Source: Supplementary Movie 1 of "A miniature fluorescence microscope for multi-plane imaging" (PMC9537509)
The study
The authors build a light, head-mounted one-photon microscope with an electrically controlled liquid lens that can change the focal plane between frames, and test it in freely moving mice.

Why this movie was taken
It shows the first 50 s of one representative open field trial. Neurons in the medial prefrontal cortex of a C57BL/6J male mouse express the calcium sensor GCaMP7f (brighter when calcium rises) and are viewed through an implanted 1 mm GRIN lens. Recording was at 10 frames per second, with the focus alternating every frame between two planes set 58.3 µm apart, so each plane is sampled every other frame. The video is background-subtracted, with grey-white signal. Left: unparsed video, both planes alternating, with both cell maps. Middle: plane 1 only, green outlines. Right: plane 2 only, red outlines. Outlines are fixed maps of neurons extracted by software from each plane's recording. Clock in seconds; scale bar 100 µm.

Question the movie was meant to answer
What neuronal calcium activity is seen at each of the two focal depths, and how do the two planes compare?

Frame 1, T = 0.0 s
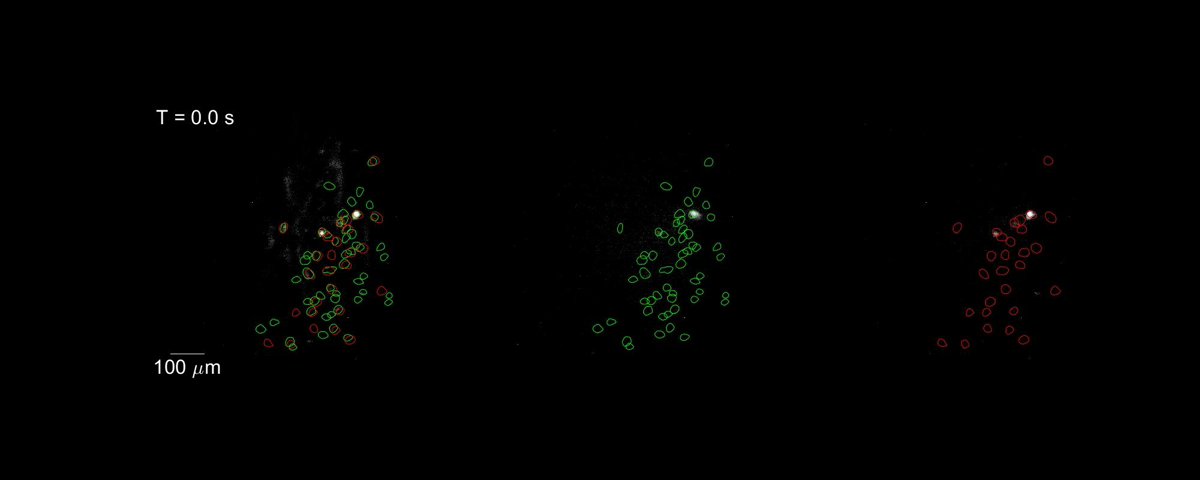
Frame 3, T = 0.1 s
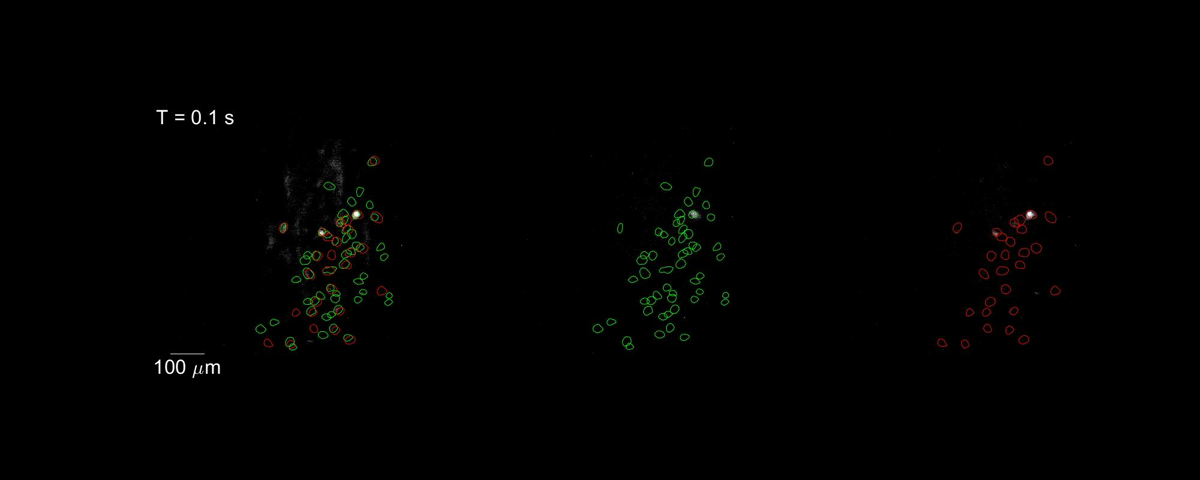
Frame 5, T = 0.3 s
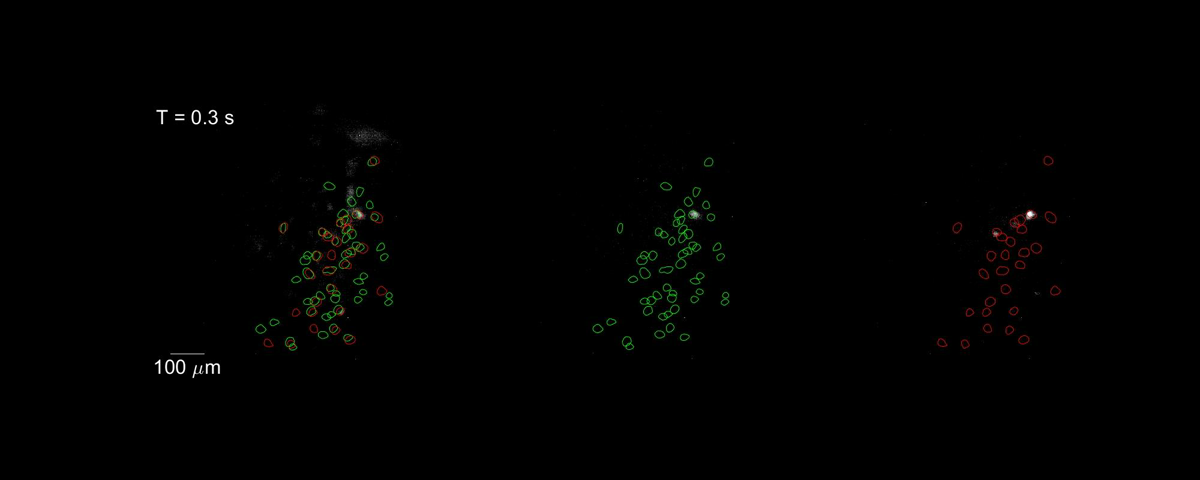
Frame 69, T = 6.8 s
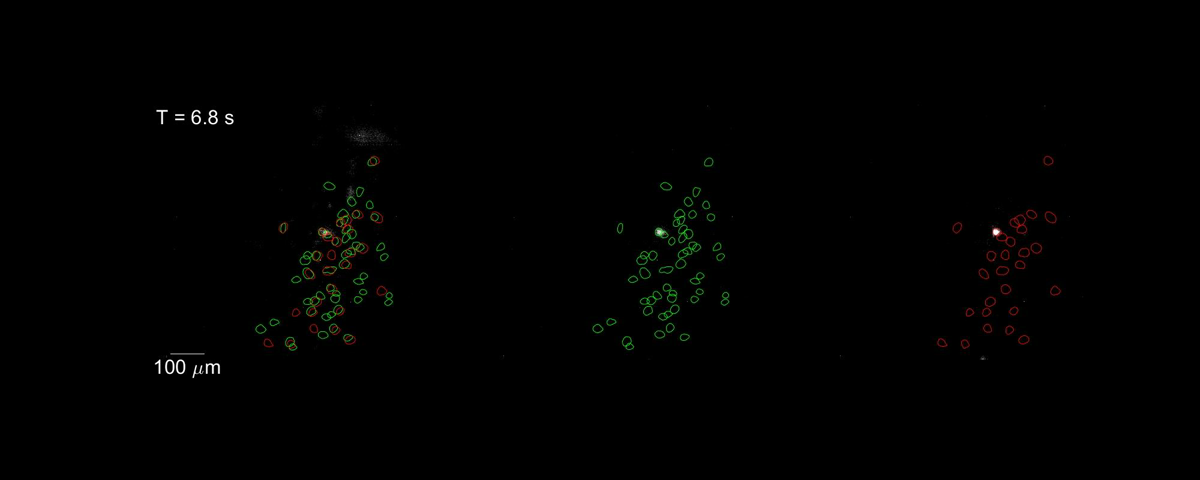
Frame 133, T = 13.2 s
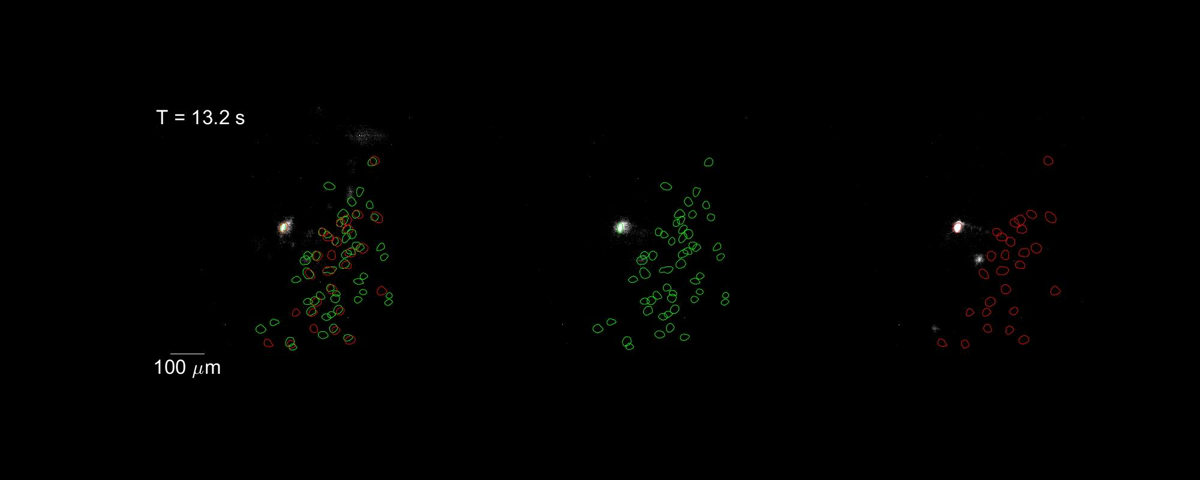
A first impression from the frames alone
Focal panels and cell maps may be exchanged, so plane 1 outlines may belong to the depth shown as plane 2. Seen: cells on plane 1-only outlines repeatedly shine mainly in plane 2 (13.2, 16-19, 23, 25.7, 37, 50 s), while cells on plane 2-only outlines favour plane 1 (9.3, 46.4 s). About three quarters of bursts favour plane 2, yet plane 1's map holds nearly twice as many neurons. In the unparsed close-ups, plane 2-focus signals of the top, edge and inner neurons seem to sit closer to the plane 1 outline, and their slightly displaced plane 1-focus signals closer to the plane 2 outline. The first image has the streak background of plane 2, and images at 0.2-0.4 s repeat the first three. Inference: adding three images (an odd number) to an alternating series swaps odd and even frames, so a recording that began at one depth would be split with the labels reversed. One swap would explain most of the mismatches that the notes treat separately. It would also change which depth appears to hold more active neurons.

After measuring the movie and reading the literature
Movie's two depth panels appear swapped
In this one movie of mouse brain cells filmed at two depths, cells outlined only in plane 1 light up mainly in the panel shown as plane 2 (15 of 16 active isolated cells), which contradicts the paper's own Figure 4 and suggests that the panels or the outline maps were exchanged.

The decisive records (lens log, raw frame index, numerical traces) are not available, so this is a test of consistency within one movie of one mouse.

A neuron should glow inside the outline drawn from its own focal depth. Here it often does the opposite. The unparsed panel is the cleanest place to look, because both depths share one display scale. Its background separates the two foci without error after frame 7. The streak focus (A) feeds the right, 'plane 2' panel; the other (B) feeds the middle panel, less sharply shown.

Of 16 active, isolated neurons outlined only in plane 1, 14 are brighter at focus A and 15 in the right panel. Only two isolated plane-2-only neurons were active; both favour B and the middle panel. Over all outlines, 30 of 35 active plane 1 cells favour A. Plane 2 cells are split, 10 of 18, so they do not by themselves favour an exchange; but the two sets differ (p=0.0004). Neurons outlined in both maps shift slightly with focus: exchanging the maps fits better in 10 of 13 measurable pairs, median error 2.16 to 1.36 pixels. The same test in the parsed panels, where outlines are burned in, is only suggestive: 11 of 15, p=0.08. The whole plane 1 map fits focus A without offset and focus B only when moved.

Figure 4 uses the same trial. Its Plane 1 image has bright right-margin cells inside plane 1 outlines; the movie shows them on the right (by eye). Twenty published Plane 1 transients, read by eye from 12 cells, are all larger in the right panel, though one (cell 59) is nearly equal. Three of three Plane 2 transients are larger in the middle. The reader's refuting test, traces matching the panels as labelled, therefore fails. Exchanged panels or maps are about 92% likely. That the slip arose in assembling the movie is inferred from Figure 4's self-consistency.

The proposed cause is untested beyond the pixels and not supported by them. Frames 4-6 repeat frames 1-3 exactly, but in every panel at once while the clock runs on, and the middle panel's opening images do not behave like a mis-split stream. Nor can the pixels say which focus is truly +0 um. Supplementary Figures 1 and 2, which might help, could not be opened.

Consequence: as labelled, plane 2 looks busier (46 v 30 bright spots) though plane 1 has more outlines; exchanged, these agree. Nothing here questions Figure 4's counts. No correction was found. There is no new biology: a labelling artefact, useful to anyone reusing the movie.

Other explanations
1. Labels correct; out-of-focus light and a brighter right panel make plane 1 cells show there (about 6%). For: right panel brighter overall; plane 2 cells show no group preference. Against: the unparsed panel has one display scale, cells 39 and 54 go the other way, pair centroids favour exchange (10 of 13), and many published Plane 1 transients are nearly absent from the middle panel (for example cell 1: 31.9 right v 0.4 middle).
2. Lateral offset between panels and maps (about 1%). Against: the best offset is zero for the green map on A; a shift cannot remove cells 1, 31, 32 or 48 from B.
Given an exchange, two further open questions:
3. Cause: three inserted images flip odd/even parsing (about 15%). For: exact repeats exist, parity flips, frame 1 has focus A. Against: all panels repeat in lockstep while the clock advances, the middle panel shows three different images in frames 1-3, and its opening differences do not match the A-B background (r 0.05 or less). A panel-order or map-order slip is as simple.
4. Fig. 4's depth labels are themselves reversed and the movie panels right (about 12%). Not excluded by pixels.

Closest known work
Nearest opened: PMC9537509 (source). Same trial, maps and traces; Fig. 4 pairs maps and images the opposite way to the movie, without comment. What is left as new is only that mismatch. PMC11663848 (same group, passages opened): same alternating-lens method; the passages found mention no correction or duplicated frames. PMC5970169 and PMC8970296 (abstract openings only): other multi-plane microscopes, no bearing on the labels. Four searches found no correction notice; notices outside PubMed Central were not searchable.

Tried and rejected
Automatic ring extraction merged overlapping outlines (53 green, 7 red; a check: 15 green, 29 red), so those counts are weak; replaced by 50 plane 1 and 28 plane 2 centres digitised by eye from Fig. 4c and refined on the movie outlines. The hand-picked pair set of a check (10 of 11; 2.16 to 0.85 px) is replaced by all mutual pairs in a check (10 of 13; 2.16 to 1.36 px; nine more dropped for low signal or under 1 px separation). The parsed-panel pair test was not significant (11 of 15, p=0.08). A global shift was rejected. The parity-flip cause was tested on opening frames and not supported. The figure file was not in the sandbox, so Fig. 4b was compared by eye and not numerically.

